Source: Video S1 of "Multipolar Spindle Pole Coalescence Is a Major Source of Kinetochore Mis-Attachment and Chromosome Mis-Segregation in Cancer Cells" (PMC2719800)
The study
The authors use human colorectal cancer cell lines to look for cellular causes of chromosome instability (CIN), the repeated gain or loss of whole chromosomes. They compare two CIN lines (HT-29 and SW620) with a chromosomally more stable line (HCT116), using immunostained fixed cells and live imaging.

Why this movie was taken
It is an example from the live-cell experiments, in which cells were followed to determine the fate of those entering mitosis and the duration of mitosis. It shows untreated HT-29 cells in a single panel, by transmitted-light phase contrast (20×, 0.4 NA objective). There is no fluorescent marker, so spindles, centrosomes and kinetochores are not labelled. Cells were kept at about 36°C. Images were taken every 30 s; the experiments ran for three hours, but the clock printed in this clip runs from 00.00 to 95.00 min. No scale bar is given.

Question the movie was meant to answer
What happens to HT-29 cells that enter mitosis during the recording, and how do they segregate their chromosomes and divide?

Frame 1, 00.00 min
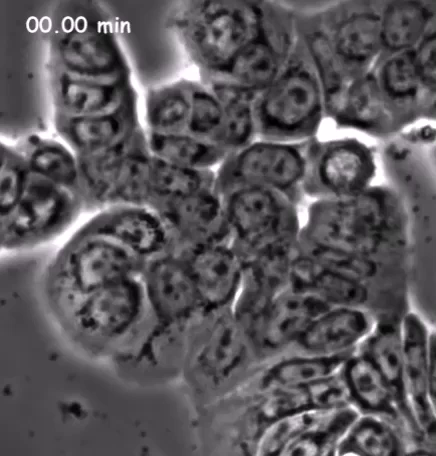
HT-29 cells are colorectal carcinoma epithelial cells that still hold together in tight islands, and here they form a crowded sheet with cell-free gaps around its edges. Normally a cell entering mitosis condenses its chromosomes, loses its nucleoli and nuclear envelope, and rounds up. A bipolar spindle then attaches sister kinetochores to opposite poles, the checkpoint holds back anaphase until every kinetochore is attached, and cytokinesis yields two daughters. HT-29 is a CIN line, so the experiment asks where that sequence goes wrong: in spindle shape, chromosome alignment, timing, segregation or cleavage. Without labels, phase density has to stand in for chromosomes, and spindle poles and attachments must be inferred.

At the start most cells are in interphase, since their nuclei keep clear outlines and dense nucleoli, which disassemble as mitosis begins. At the island's free edge, two large nuclei lie pressed together within what looks like one broad, spread cell body. This may be a binucleate cell, perhaps left by an earlier failed division, or two cells whose boundary is not resolved. Both nuclei still contain dense bodies, so neither is clearly mitotic. One compact, round cell beside a gap could be rounding for mitosis or detaching, but I see no metaphase plate or separating chromosomes anywhere yet.

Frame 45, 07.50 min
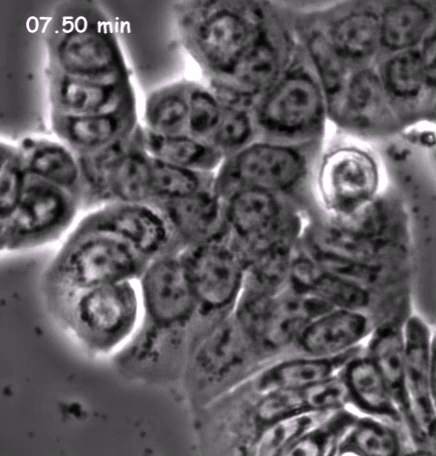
The round cell beside the gap is now very probably entering mitosis. Between about 1 and 5 min it pulls in the flat cytoplasm linking it to its neighbours and becomes a tall, refractile sphere. In other cells, Cdk1 loosens substrate adhesions while RhoA and myosin II tighten the cortex and osmotic pressure pushes outward, making room for a spindle. Its clear nuclear outline gives way to irregular dense clumps, probably condensed chromosomes in prometaphase, though no plate is visible. Apoptosis can also round a cell, but the mostly smooth outline, without widespread blebbing, argues against it.

A second cell follows at the island's free edge: from about 3.5 min, the lower member of the paired nuclei gains its own tightening, halo-rimmed border, while the other keeps its interphase look. This makes two closely apposed cells likelier than the binucleate cell I suggested. The lower cell may be in prophase, but its dense bodies leave the stage uncertain.

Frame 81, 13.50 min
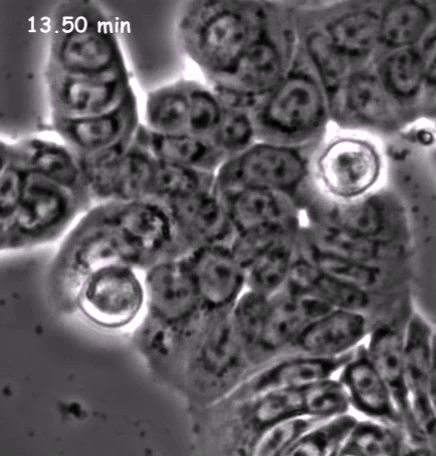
The lower cell of the pair now commits to mitosis. It pulls its spread margin back from the island's edge mainly between 7.5 and 9.5 min, then tightens more slowly into a refractile sphere. Its distinct nuclear outline gives way to mottled, granular contents by about 10.5 min, so nuclear envelope breakdown and prometaphase are probable, though the thicker, brighter sphere also hides detail. Its partner stays flat, with a nucleus and dense nucleolus, even as this cell rounds alone. Nuclei sharing cytoplasm usually enter mitosis together, so this further supports two separate cells.

The cell beside the gap completes its rounding, losing the remaining broad contact with the neighbour below. Its dense material stays irregular but is gathered near the centre, perhaps chromosomes congressing on a spindle; a tilted or face-on plate could look similar. Neither cell shows anaphase separation or a furrow. That is compatible with normal spindle assembly, and it is too early to call either cell delayed.

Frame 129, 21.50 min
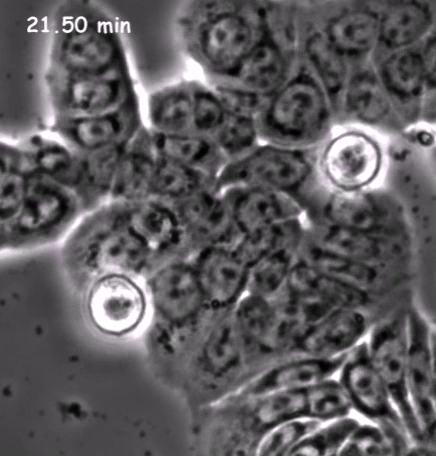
The lower cell now reorganises its chromosomes, most likely progressing through prometaphase. At 13.5 min its dense, granular material still filled much of the sphere. From about 16 to 17.5 min a distinct mass emerges, and by 21.5 min it is compact and near-central, surrounded by clearer cytoplasm. Microtubule capture and kinetochore motors probably pull and push the chromosomes toward the spindle equator. Further rounding, which makes the cell more refractile, could sharpen this contrast but would not by itself gather the material. The mass is slightly elongated, so a plate may be forming, but it is too irregular to call metaphase.

The cell beside the gap keeps its central, clumpy mass, with no clear plate, separation or furrow. It has been round for roughly 17 to 20 min, still ordinary for human cells before anaphase. An active spindle checkpoint would explain the wait, but unaligned chromosomes cannot be distinguished from a tilted plate. The lower cell's flat partner keeps its nucleoli and remains in interphase.

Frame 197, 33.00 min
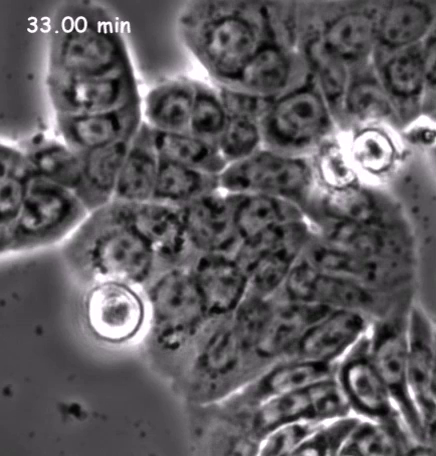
The cell beside the gap exits mitosis and divides in two. Before this its dense mass stays slightly elongated in one direction, roughly at right angles to the coming division axis, so this was probably an uneven metaphase plate seen edge-on. By 29 min the cell lengthens and the mass splits into bands, as expected for anaphase. By 31 min a furrow pinches between two separate dense masses, and by 33 min two rounded bodies each hold a compact mass. Checkpoint release probably let APC/C destroy securin and cyclin B, freeing sister chromatids while RhoA and myosin II constricted the equator.

Rounding to anaphase took roughly 25 min, so there was no prolonged arrest. Division into two implies a functionally bipolar spindle, but a smaller, paler body trails behind the outer mass from about 30 min and still lies on its furrow side at 33 min. It could be lagging chromatin or an organelle cluster.

The lower cell reaches probable metaphase: by 25.5 min its mass has narrowed into a bar about twice as long as wide, which persists to 33 min without separating. A small dark patch lies off the bar, toward the sheet. It could be an unaligned chromosome or organelles; phase contrast cannot tell them apart.

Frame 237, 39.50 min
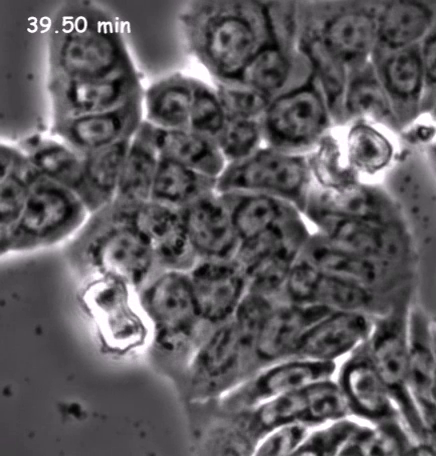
The lower cell now enters anaphase and starts to cleave. Its bar-like plate lies nearly at right angles to the later division axis until 35.5 min. At 36 to 36.5 min it splits into two dense masses while the cell is still round, so chromatids probably move poleward first. The cell lengthens from about 37 min and a waist indents by 39.5 min. The masses move from about a quarter to two-thirds of the round cell's diameter apart between 36 and 38.5 min, as spindle elongation probably drives the poles apart and midzone signals activate RhoA and an actomyosin ring. From probable envelope breakdown to anaphase took about 26 min, close to the first cell. Two opposed masses imply bipolar segregation, but paler, discrete bodies remain between them at 38 to 39 min. These could be lagging chromatin, organelles or midzone.

The first cell's daughters bleb from about 34 to 36 min, throwing out uneven bumps, and become less refractile, most irregularly in the daughter nearer the sheet. The outer one is already smoother by 38 to 39.5 min. This is more likely cortical contraction in telophase than spreading, since neither gains a flat margin.

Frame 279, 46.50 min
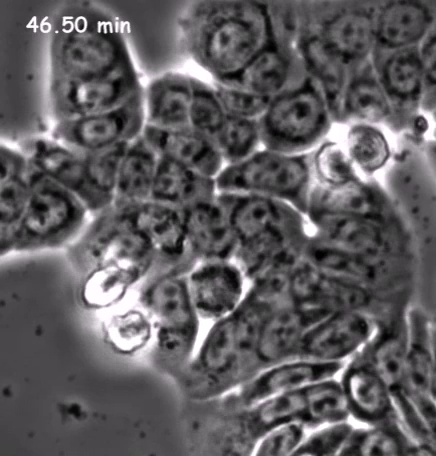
The lower cell completes furrow ingression, its waist at 39.5 min closing into a boundary between two rounded bodies by 40.5 min. Actomyosin constriction is therefore fast, but abscission of the intercellular bridge usually takes much longer and cannot be judged here. Each daughter holds one dense mass, so division is bipolar at this resolution; equal chromosome number remains unproven. The lower daughter blebs along its outer side through the interval, so uneven cortical contraction now follows cleavage here too. By 46.5 min its mass looks more diffuse, perhaps as chromatin begins to decondense.

A third cell, inside the island, now probably enters mitosis. From about 40 min it draws in its margins, opening a gap beside it, and is nearly round by 44 min. Its nucleoli and nuclear outline fade while dense granules stay around the periphery, suggesting late prophase or prometaphase. No plate is visible.

The first cell's daughters have taken their blebs back in: both have smooth, rounded outlines from about 40.5 min.

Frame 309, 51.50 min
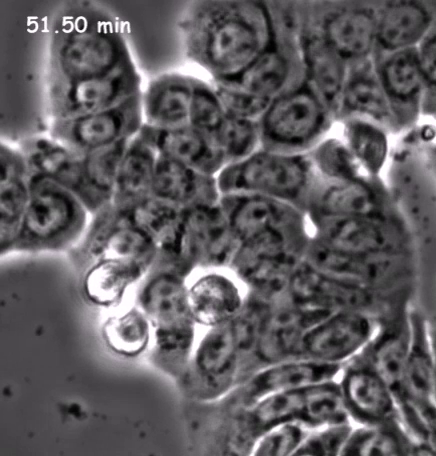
The first cell's two daughters are now leaving their rounded mitotic shape, some 18 to 20 min after cleavage. The one nearer the sheet loses its bright rim from about 49 min. Its sister follows by 51.5 min, becoming angular and pressed against it. With Cdk1 activity low, the cortex probably relaxes while integrin and cell–cell adhesions rebuild. Reformed nuclei are not yet clear. The lower cell's daughters, about 11 min past furrow closure, remain rounded and refractile, consistent with their later exit; the lower one's surface bumps shrink to a single shallow shoulder.

The third cell keeps rounding: its halo thickens, mostly between 47.5 and 50 min, and the dark peripheral band thins as mottled material fills the interior. Nuclear envelope breakdown and prometaphase are now probable, with chromosomes perhaps moving inward, although a taller, more refractile cell could itself hide the dark band. No plate is visible, so I cannot judge alignment.

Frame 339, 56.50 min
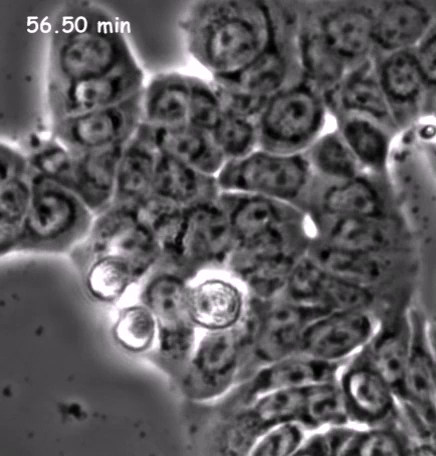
The first cell's daughters now go back into the epithelial sheet, so their mitotic exit is sustained. The outer daughter loses the rest of its bright rim and changes from an upright, angular body to a low oval, while its sister flattens beside it and the bright cleft between them narrows to a line by 56.5 min. About 25 min after cleavage, falling cortical tension and renewed adhesion probably let both spread. Their interiors stay dark and granular, so I cannot yet make out reformed nuclei or nucleoli.

The third cell finishes rounding: its last dark peripheral crescent disappears by about 54 min, leaving a uniformly refractile sphere. Its interior is granular, with no central mass or plate, which fits prometaphase, but brightness from its height may mask the chromosomes.

The lower cell's daughters stay rounded and smooth-edged about 16 min after furrow closure. The lower one shifts slightly toward the sheet, perhaps drawn in by remaining adhesions, but neither has begun to spread.

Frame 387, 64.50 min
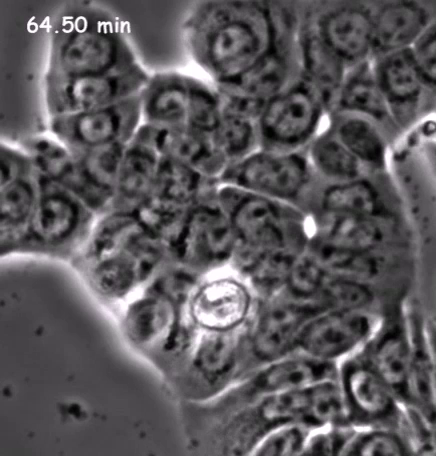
The lower cell's daughters now leave their rounded mitotic state together. The lower one starts to dim first, its bright rim narrowing to a thin crescent by about 59.5 min; the upper one loses its rim mostly from 60 to 63 min. By 64.5 min both lie low and dark against the sheet. The main loss comes about 20 min after furrow closure, close to the first cell's daughters, so falling cortical tension and renewed adhesion probably follow a similar timetable in both divisions. Their interiors are dark and mottled, so reformed nuclei remain unproven.

The third cell reorganises its chromosomes. Its scattered granules give way, mostly after 62 min, to an irregular, elongated central mass flanked by clearer cytoplasm, and the cell becomes slightly oval. Congression toward a metaphase plate is likely, but the mass is too uneven to confirm alignment, and no separation or furrow appears.

The first cell's daughters keep spreading: the bright cleft is gone and the outer one gains a pale cytoplasmic margin.

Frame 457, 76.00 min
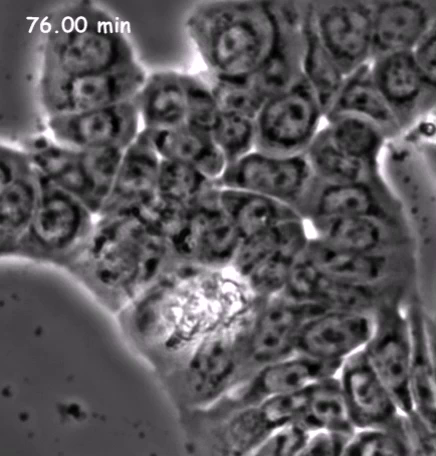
The third cell enters anaphase and cleaves. Its central mass stays compact and bar-like to 68.5 min, probably a plate or just-separating chromatids. By 70.5 min the cell has elongated toward the free edge and narrowed into two lobes, so segregation and most furrowing took about 2 min. Probable envelope breakdown to anaphase was about 20 min, again with no long arrest. Two lobes imply a bipolar spindle, though a dense mass is clear only in the inner one, so equal segregation is unproven.

From about 70.5 min the outer lobe turns lumpy, and by 76 min both break into small refractile bumps that blur their boundary. Cortical blebbing under high myosin tension is likely: daughters of both earlier divisions blebbed at the same stage and recovered. Here it is more extensive, and furrow regression or cell death cannot yet be excluded.

The lower cell's daughters flatten into the sheet, and the bright gap between them closes to a thin line. The first cell's daughters also stay low, so both pairs' mitotic exit persists. By 76 min a rounded body is emerging inside the outer one, perhaps a reforming nucleus.

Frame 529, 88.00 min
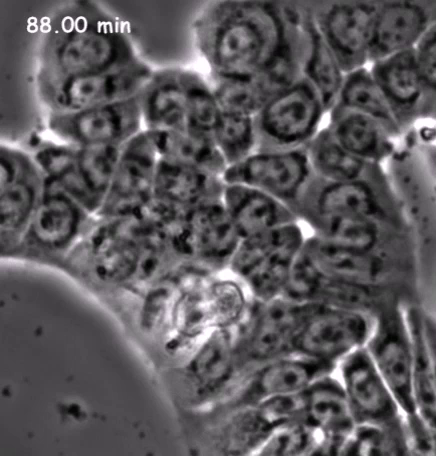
The third cell's daughters recover from their blebbing and begin leaving mitosis, which weakens the cell-death and furrow-regression readings. From 78 min their small refractile bumps shrink back, and by 82 to 84 min two mostly smooth lobes remain on either side of a persistent waist. In other cells a cortex reforms inside each bleb and pulls it in [PMC4632591], so contractile forces were probably settling as the ring finished closing. A dense mass now appears in each lobe, most clearly from 82 to 86 min, supporting two-way segregation where I could previously see only one; equal chromosome number and abscission remain unproven.

Both daughters then dim, mainly after 86 min. The outer loses more of its bright rim, while the inner stays rounder. This begins some 16 min after furrowing, close to the earlier divisions.

The first cell's outer daughter now shows a round nuclear outline with dense bodies inside, so its nucleus and perhaps nucleoli have probably reformed. Its sister is less clear: two pale compartments lie side by side with a dark line between them, which could be a lobed nucleus or a nucleus beside a vacuole.

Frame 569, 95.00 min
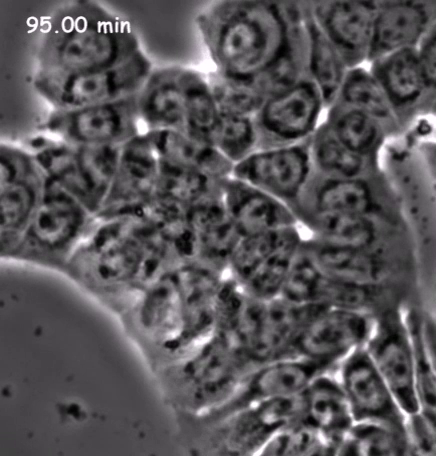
The third cell's daughters complete the change from mitotic spheres to low cells in the sheet, so furrow regression now looks unlikely. The outer daughter loses most of its bright rim by about 89.5 min. The inner one follows, becoming a dark oval by 90.5 min and then a narrow, mottled body wedged between neighbours by 95 min. This comes about 20 to 24 min after furrowing, so cortical relaxation and re-adhesion again follow a similar timetable. The inner daughter keeps dense, dark clumps and neither shows a clear nuclear outline, so nuclear reformation remains unproven. The first cell's daughters were also dark at this stage before a nucleus appeared, so darkness alone does not suggest death.

No other cell visibly rounds up. All three cells followed here reached anaphase about 20 to 26 min after probable envelope breakdown, and each divided in two without prolonged arrest. In HT-29, then, instability need not involve failed or multipolar division: errors could pass through an outwardly bipolar anaphase. The pale bodies left between the separating masses in the first two divisions are candidates for lagging chromosomes, but phase contrast cannot identify them. Nor can it exclude merotelic attachments or a transiently multipolar spindle, and three cells cannot establish how often errors occur.

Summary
HT-29 cells divide by temporarily leaving their epithelial sheet: they round up, probably align chromosomes on an unseen spindle, segregate them, cleave and rejoin their neighbours. Three cells did this. The first, beside the gap, began rounding at about 1 min, entered probable anaphase at 29 min and had cleaved by 33 min. The second, at the free edge, started rounding at about 3.5 min, held a bar-like plate from 25.5 to 35.5 min, segregated at 36–38.5 min and closed its furrow by 40.5 min. The third, inside the island, drew in from about 40 min, showed a bar-like chromosome mass by 68.5 min and furrowed by 70.5 min. Daughters of all three blebbed around or after cleavage and recovered. Roughly 16–24 min after cleavage each pair lost its rounded shape, probably as Cdk1 activity and cortical tension fell and adhesions returned. Nearly an hour after cleavage the first cell's outer daughter shows a round nuclear outline with dense bodies, so its nucleus has probably reformed.

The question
Partly answered. All three cells seen entering mitosis divided into two, with no prolonged arrest, multipolar cleavage or death. Probable envelope breakdown to anaphase took about 20–26 min, although breakdown itself is inferred. In the first two cells the elongated mass lay within about 15° of perpendicular to the later division axis, as an edge-on plate should. Bipolar segregation is the likeliest reading. Unlabelled phase contrast cannot exclude lagging chromosomes, merotelic attachments or unequal chromosome number. In cancer cells with extra centrosomes, transient multipolar spindles can cluster into a bipolar one before dividing [PMC6422193]; that would also be invisible here, so the cause of CIN stays open.

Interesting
Paler, discrete bodies lie between the separating masses in the second cell at 38–39 min and trail the outer mass in the first from about 30 min. They could be lagging chromosomes, organelles or midzone material. I am fairly confident they are there, not of what they are. Imaging DNA and kinetochores through anaphase, then checking the daughters for micronuclei, would test it.

Blebbing accompanies cleavage in all three divisions: at about 34–38 min in the first cell's daughters, 39–50 min mainly in one of the second's, and 70.5–80 min in the third's, where it is most extensive. Excess polar contractility could explain it, as could weak membrane–cortex attachment while actomyosin is cleared from the poles, a clearance known in other cells leaving mitosis [PMC8490981]. The blebs are clear, their cause is a guess. Imaging myosin II and ezrin, with mild myosin inhibition, would test it.

The island's free edge bulges outward at 00.00 min but is concave by 64.50 min. It retreats in two steps: as the second cell rounds, at about 7.5–11 min, and again at about 50–70 min, while that cell's daughters flatten. Mitotic rounding may pull in the first step, but the second suggests wider contraction of the island. The shape change is clear; the link is a guess. Traction-force imaging of edges with and without mitoses, or laser cuts of junctions, could separate these.

